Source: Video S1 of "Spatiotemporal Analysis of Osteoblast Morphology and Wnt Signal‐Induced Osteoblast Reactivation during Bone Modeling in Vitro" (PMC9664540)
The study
The authors culture primary calvarial osteoblasts from newborn CAG-EGFP mice under differentiation conditions, in which they form bone nodules, and use two-photon microscopy to follow cell shape, cell behaviour and collagen matrix in the living culture. They also test the effect of activating Wnt signalling in long-term cultures.

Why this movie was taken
It is part of the close-up description of living cuboidal osteoblasts, without any drug treatment mentioned. Green is EGFP, expressed by the cells themselves; no matrix (second harmonic) channel is evident. Single panel. Such close-ups were taken with fast resonant scanning at 4–8× zoom, 950 nm excitation. The printed clock runs from 0 to 58.093 s; with about 71 distinct images, this is roughly 0.8 s per image. The scale bar is unlabelled (25 µm in the related figure, so probably but not certainly the same here). The culture day and whether this is one optical plane are not stated.

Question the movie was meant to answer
What do the outlines and surfaces of cuboidal osteoblasts do over about one minute, and does this differ between cells or parts of a cell?

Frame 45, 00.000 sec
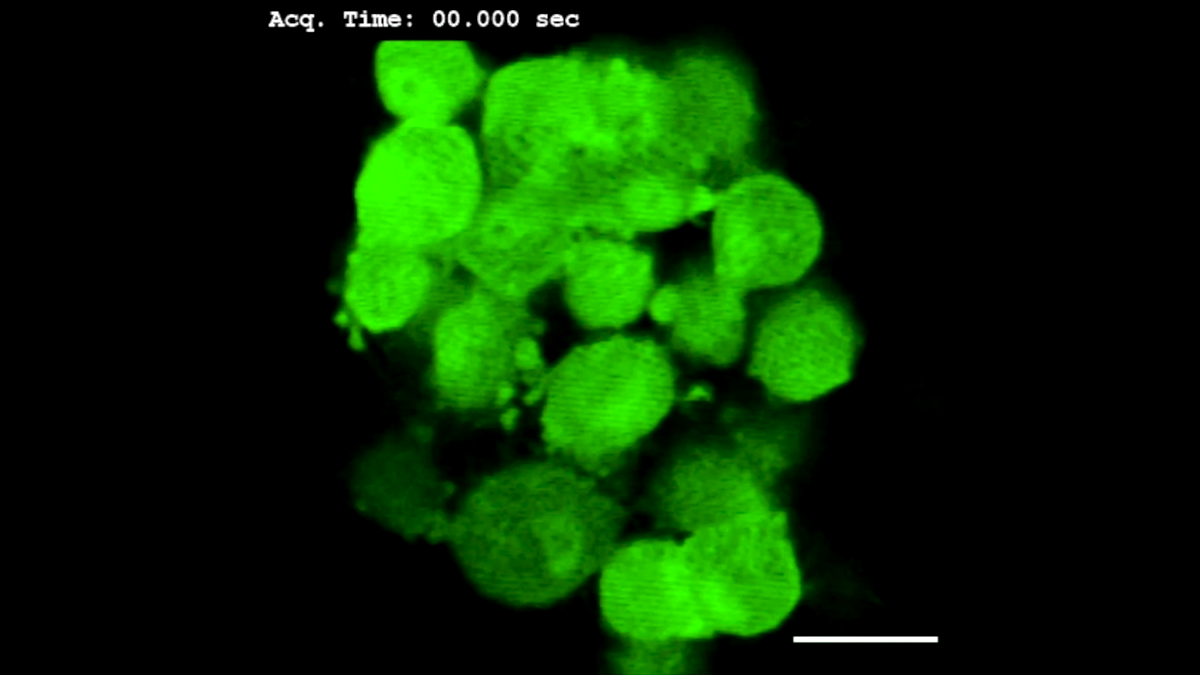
Living cuboidal osteoblasts, the cells that secrete type I collagen and promote its mineralization in bone, are packed here as a cluster of rounded and polygonal bodies. EGFP made by the cells appears to fill their interiors, so it traces cell volume and outline but reports neither actin nor collagen; the dark gaps between cells could hold fluid or unlabelled matrix. If the bar is 25 µm, most bodies are about 15–25 µm across. Brightness differs between cells, probably through both EGFP level and depth in the nodule.

In animal cells generally, a contractile actomyosin cortex beneath the membrane resists internal pressure. Where the cortex ruptures or the membrane detaches from it, cytoplasm can push out a bleb, which typically grows for some 10–30 s and is then pulled back by a rebuilt cortex over about 1–2 min (PMC4632591), sometimes faster. A one-minute recording should therefore catch growth and at least part of retraction, and help tell them from slower, actin-driven protrusion.

At the start, many cells have smooth, convex borders, while others carry small EGFP-containing knobs, clustered at the left margin and beside the large central cell. A larger rounded knob abuts a cell to the right of centre. These could be blebs, process tips cut in cross-section, or shed fragments, including from dying cells; one frame cannot show whether they move or remain attached.

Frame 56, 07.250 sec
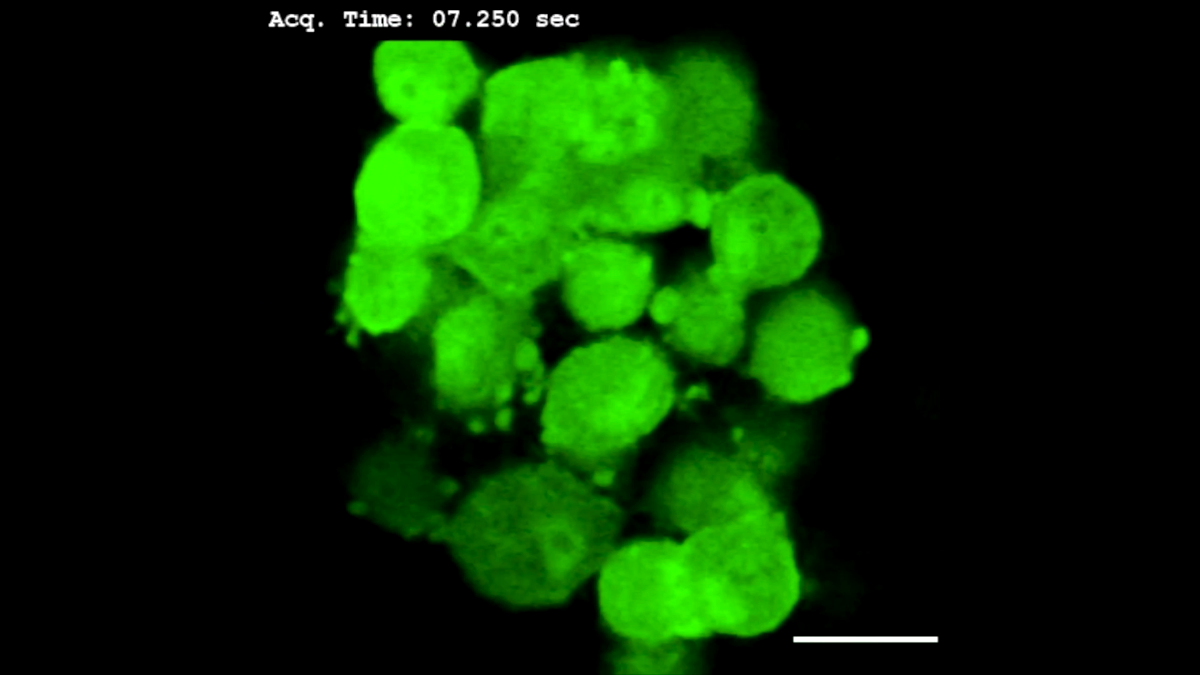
The osteoblasts are making new surface protrusions within seconds, which favours blebbing for at least some of the knobs. The rightmost cell shows it best: its outer border is nearly smooth at first, carries a slight bump by about 4 s, and by 7 s bears a rounded, EGFP-filled knob. If the bar is 25 µm, the knob is about 3 µm across and its tip advanced at roughly 0.4 µm/s, probably faster than most actin-driven protrusion. Cytoplasm under pressure probably pushed the membrane out where the cortex had locally weakened or detached; neither actin nor membrane is labelled to confirm this.

A pointed tip between the elongated upper cell and its round neighbour swells into a blunt knob, and another knob becomes distinct below the large central cell, though movement into focus could contribute there. Meanwhile the larger knob right of centre barely changes, and the cell bodies hold their places, so the activity is local to patches of surface. No complete retraction is clear yet.

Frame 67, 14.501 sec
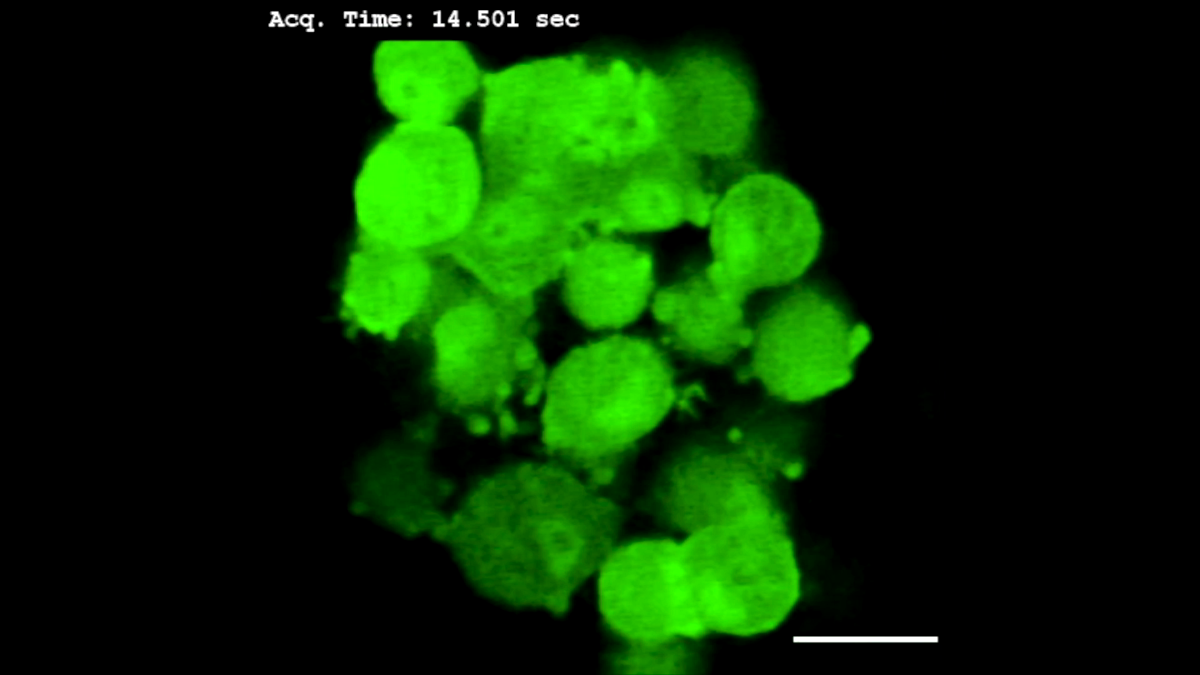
The osteoblasts keep producing protrusions at scattered sites while some earlier ones subside, so neighbouring patches of surface are at different stages. The rightmost cell's round knob lengthens into a blunt finger by about 10 s, then nearly stops growing. A bleb could stall this way as pressure is relieved or a new cortex forms beneath its membrane, but a blunt finger could also be supported by actin.

The large, dim polygonal cell pushes out a knob from its lower border from about 8 s, and another knob appears beside the dim cell at lower right by about 12 s. In contrast, the knob between the elongated upper cell and its round neighbour shrinks and becomes angular, suggesting partial retraction, though it could also be leaving focus.

Beside the large central cell, a compact clump resolves into thin, branched projections. These look unlike round blebs and may be actin-supported processes, so more than one type of protrusion is probably present. Most cell bodies still hold their shape.

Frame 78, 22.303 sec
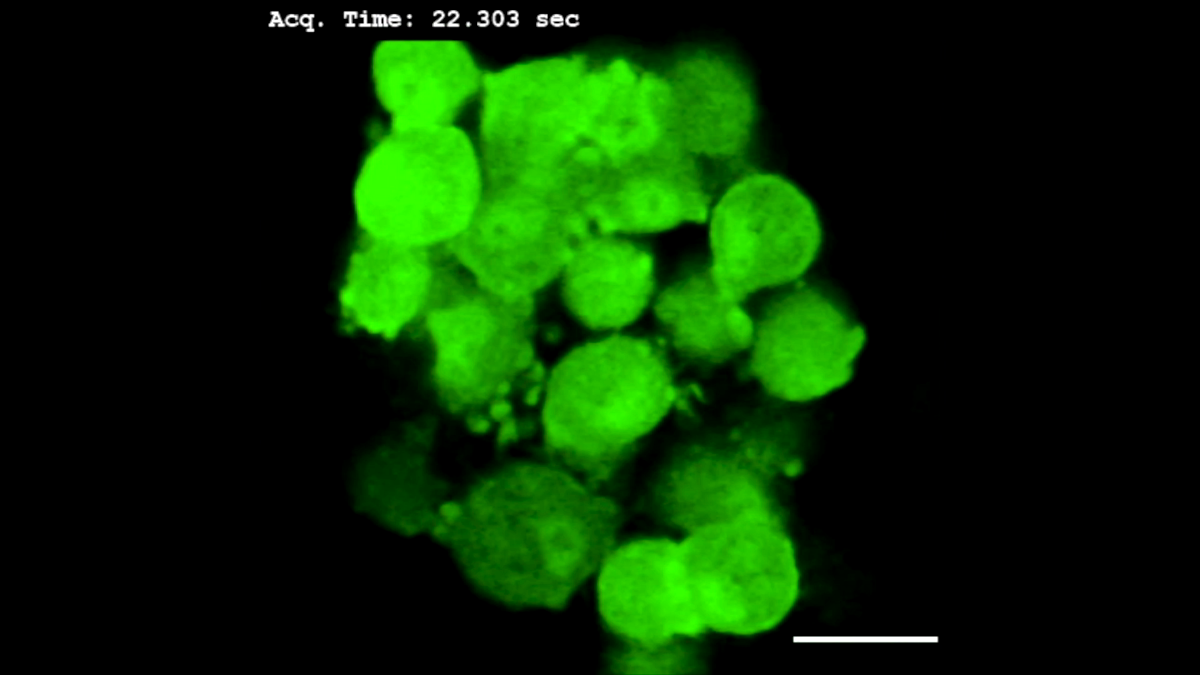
The osteoblasts now show both halves of a bleb cycle: older protrusions are pulled back while new ones swell elsewhere. The rightmost cell's finger, slowly shortening since about 14 s, has lost roughly half its height by 22 s and broadened into a pointed shoulder, and the dim polygonal cell has reabsorbed about half of the knob on its lower border. Shrinkage over many seconds, slower than the outgrowth, fits a rebuilt actomyosin cortex contracting beneath the membrane, though neither is labelled.

The small cell right of centre is most telling. Its left knob has been sinking gradually into the body since about 10 s and is now only a low, dim lobe, while a similar knob appears on its opposite side at about 14 s and swells to roughly 2 µm by 17 s (if the bar is 25 µm). The merging argues against the left knob being a shed fragment, as first considered. Cytoplasm displaced from one bleb might help inflate the next, but independent cortical weakening would look the same.

From about 17 s, a new bulge fills the gap between the two upper-left cells, and a bright knob appears between the dim polygonal cell and its dim left neighbour. The thin branched projections persist, supporting a different, more stable structure. Knobs that merely fade could have left focus.

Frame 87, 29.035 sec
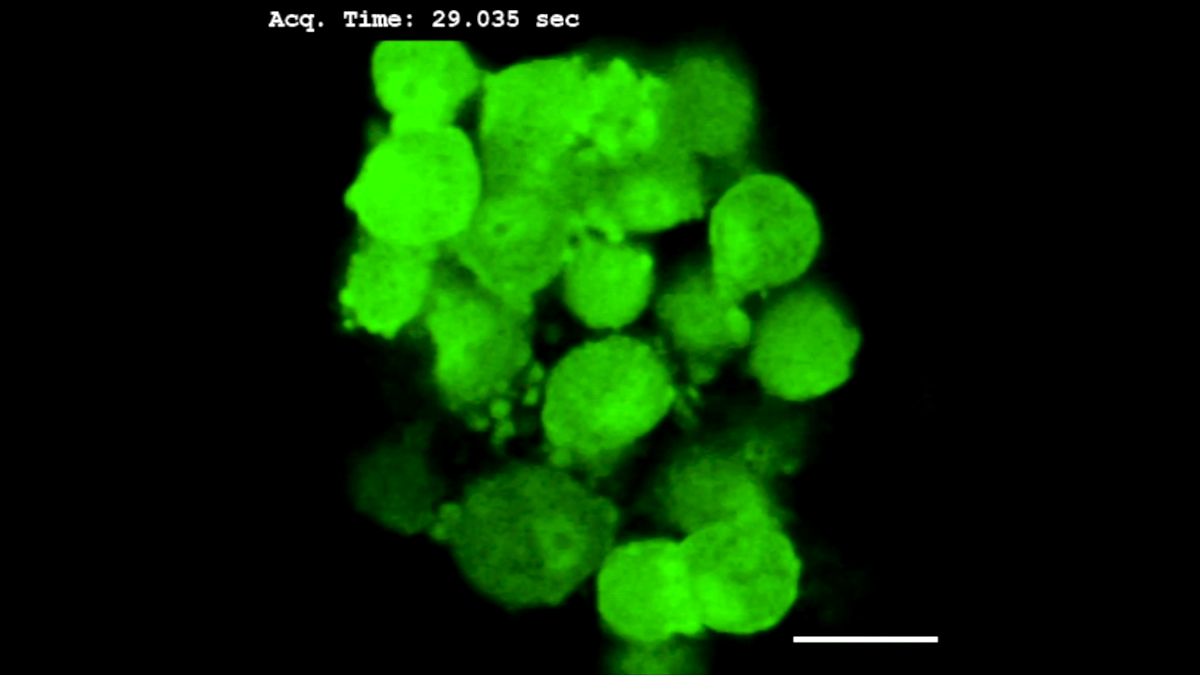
The osteoblasts are starting blebs on surface that had been quiet, while an earlier bleb nears the end of its cycle. The bright, round upper-left cell had kept a smooth outer border; a small bump appears there by about 25 s and has become a blunt cone by 29 s, roughly 2 µm high if the bar is 25 µm. The rest of its outline hardly changes, so the cortex has probably yielded only locally.

The rightmost cell has now drawn its finger down to a slight corner. From first bump at about 4 s, that makes a cycle of some 25 s, with outgrowth about three times faster than retraction, as expected if pressure drives the first and actomyosin contraction the second.

A short lobe extends from the underside of the elongated upper cell toward the small round cell beneath it, at the opposite end from the tip that carried a knob earlier. Knobs also appear below the small cell right of centre and at the lower edge of the large central cell, though either could have entered focus. The small cell's right knob persists, so bleb lifetimes differ even between neighbours.

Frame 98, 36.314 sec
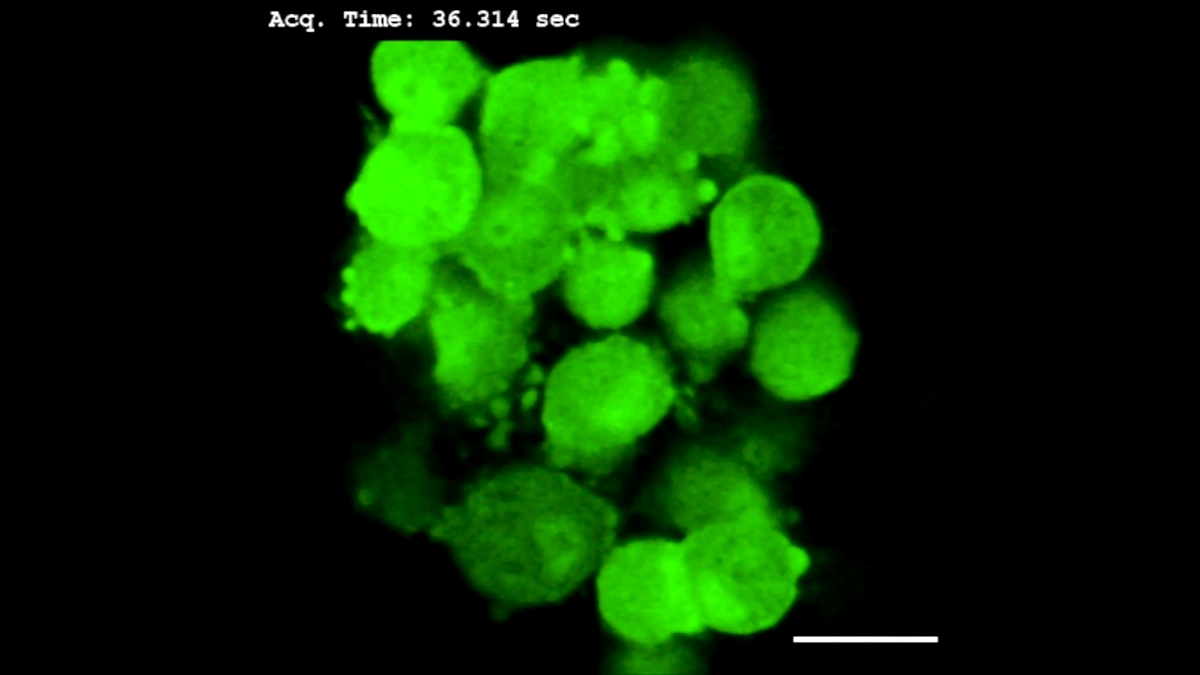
The osteoblasts start a fresh set of blebs, some on borders that had been quiet and one at a site used before, so the activity is neither synchronised nor running down. The brighter round cell at lower right bulges by about 31 s and carries a rounded, EGFP-filled knob by 33 s that then changes little: fast inflation followed by a stall, as in the rightmost cell earlier. The elongated upper cell pushes out a bead by about 35 s from the same tip whose blunt knob had sunk back by about 20 s. The bead grows to roughly 3 µm by 36 s (if the bar is 25 µm), and its narrow base suggests that cytoplasm passed through a small weak spot in the cortex. A repeat within about 15 s suggests that this patch yields readily, perhaps because its new cortex is still weakly attached.

The left-margin cell adds a round bead to the row on its outer border. The small cell right of centre has drawn in about half of its right knob, probably by cortical contraction. The upper-left cell's cone has stalled. Knobs on the dim polygonal cell's underside and its dim left neighbour are also new, though focus could contribute. The thin projections beside the large central cell persist, still unlike blebs.

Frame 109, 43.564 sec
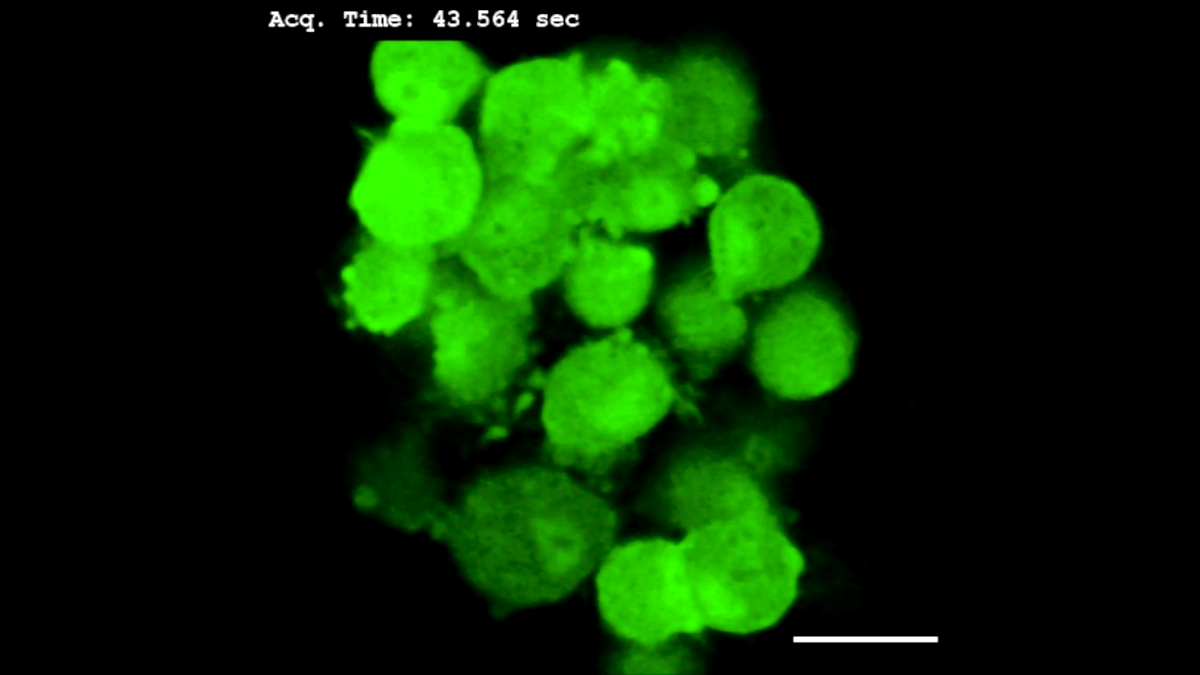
Retraction now dominates, as several osteoblasts pull in blebs they had inflated earlier. The brighter round cell at lower right draws its knob down to a low, blunt corner, some 14 s after the first bulge. The upper-left cell's cone has lost about half its height, and the rightmost cell has lost even its residual corner, completing its cycle. Between the two upper-left cells, the dim bulge that filled the gap has largely faded, and a thin, pointed spike, first seen there at about 36 s, now stands out. It might be a fibre left behind by the collapsing bleb or a separate, actin-supported process.

Inflation has not stopped. The large central cell raises a small bead on its upper border from about 41 s, and the knob on the dim left-hand cell enlarges to roughly 4 µm if the bar is 25 µm. The elongated upper cell's bead persists, but its base has broadened, perhaps an early stage of resorption.

Left of the large central cell, several rounded knobs give way to fewer, slimmer, angular pieces. These may be collapsing blebs or processes crossing the focal plane, since their attachments are not visible.

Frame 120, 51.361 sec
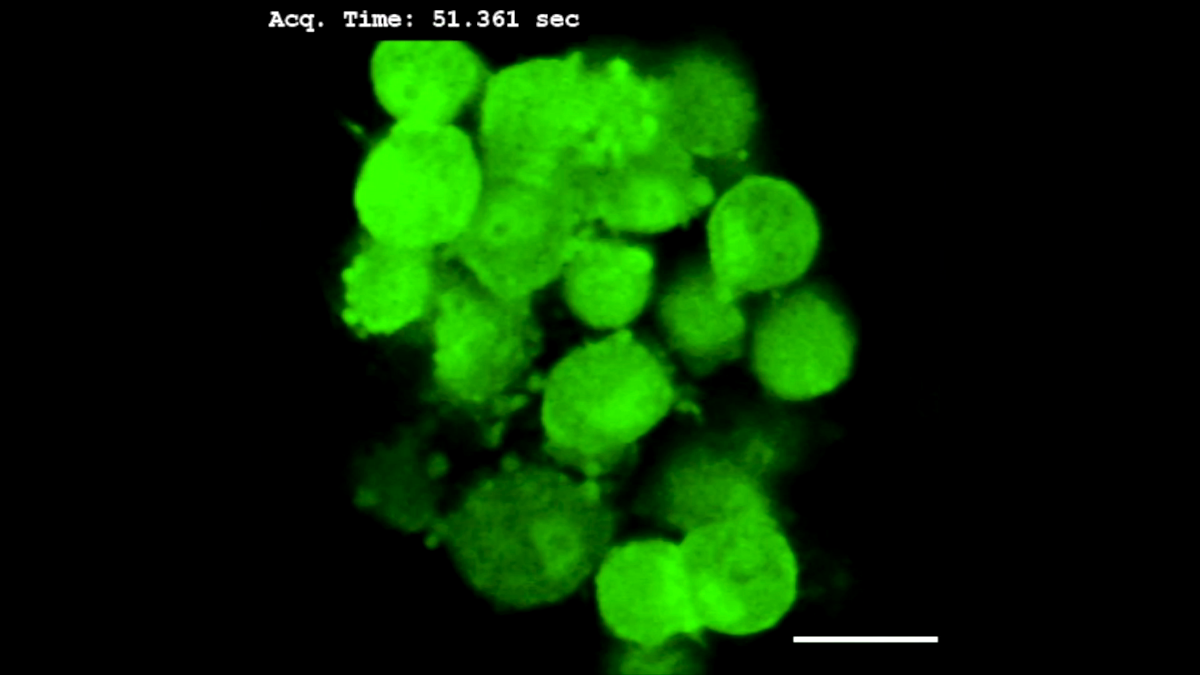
The osteoblasts finish several bleb cycles while new blebs start lower in the cluster, so activity moves to other patches of surface instead of stopping. The brighter round cell at lower right resorbs its last corner and is smooth by 51 s, about 20 s after the first bulge, close to the rightmost cell's 25 s. The upper-left cell also regains a smooth border some 26 s after its bump, and the elongated upper cell's bead sinks on its broadened base, supporting resorption. The small cell right of centre has almost levelled its right knob, but took about 36 s. Broadly similar return times suggest a shared process, probably cortex reassembly and actomyosin contraction, whose pace varies between blebs.

From about 46–48 s, round knobs appear on the inner side of the dim left-hand cell, on the dim polygonal cell's upper border and in the gap below the large central cell. The first is roughly 4 µm across if the bar is 25 µm. The dim cell's earlier outer knob meanwhile shrinks. These are probably new blebs, but in such dim cells some could have drifted into focus. The thin projections right of the large central cell shift but persist, unlike the blebs.

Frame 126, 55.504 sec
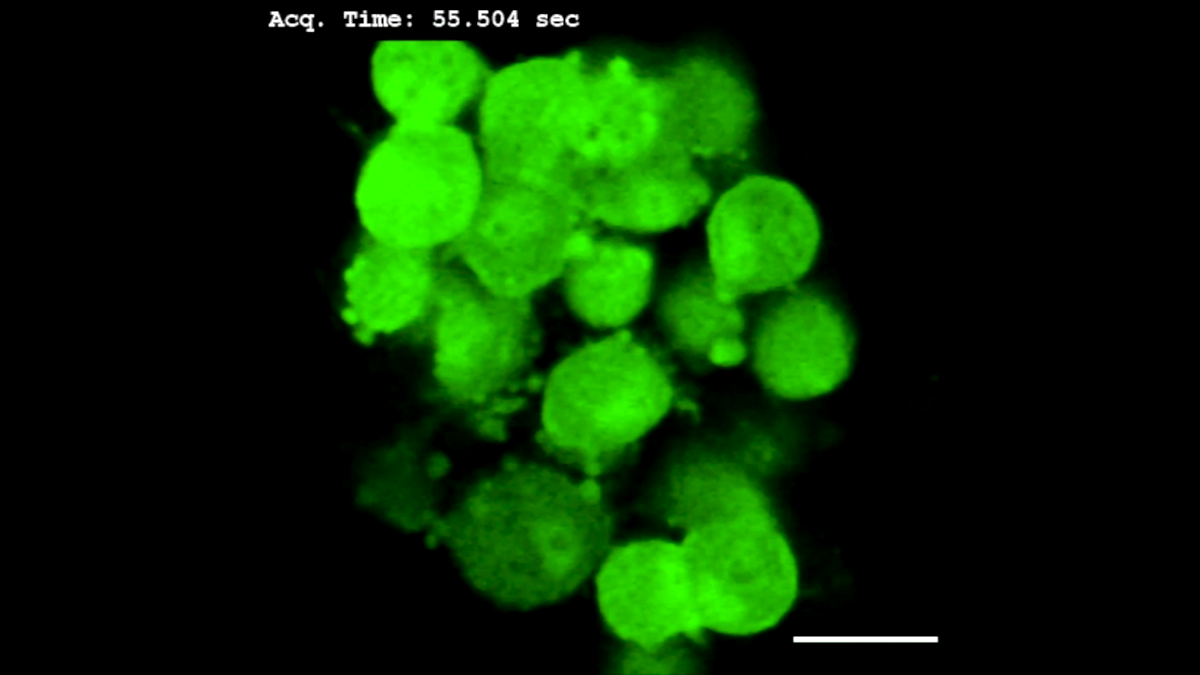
The small, dim osteoblast right of centre, next to the rightmost cell, is inflating the clearest new bleb of this interval, on a third side after its left and right knobs. Its lower edge carries almost no knob at about 52 s, a distinct bead at 53 s, and an oval knob roughly 6 µm wide by 55.5 s, if the bar is 25 µm. This matches the earlier rapid outgrowths, which were probably driven by cytoplasmic pressure. It starts just as the right knob is nearly resorbed, though the order alone does not show that one feeds the other. The bleb outshines its own cell body, perhaps because it lies in focus while the body is largely out of plane, or because fewer organelles exclude EGFP there. The bead first appears almost separate, so its neck may lie outside the plane, and some drift into focus is possible.

The elongated upper cell's tip bead has meanwhile sunk to a blunt point about 20 s after it appeared, close to the other retraction times. A knob between the small central cell and its upper-left neighbour becomes rounder and brighter, its owner unclear. The thin projections persist, so blebbing continues alongside these steadier structures.

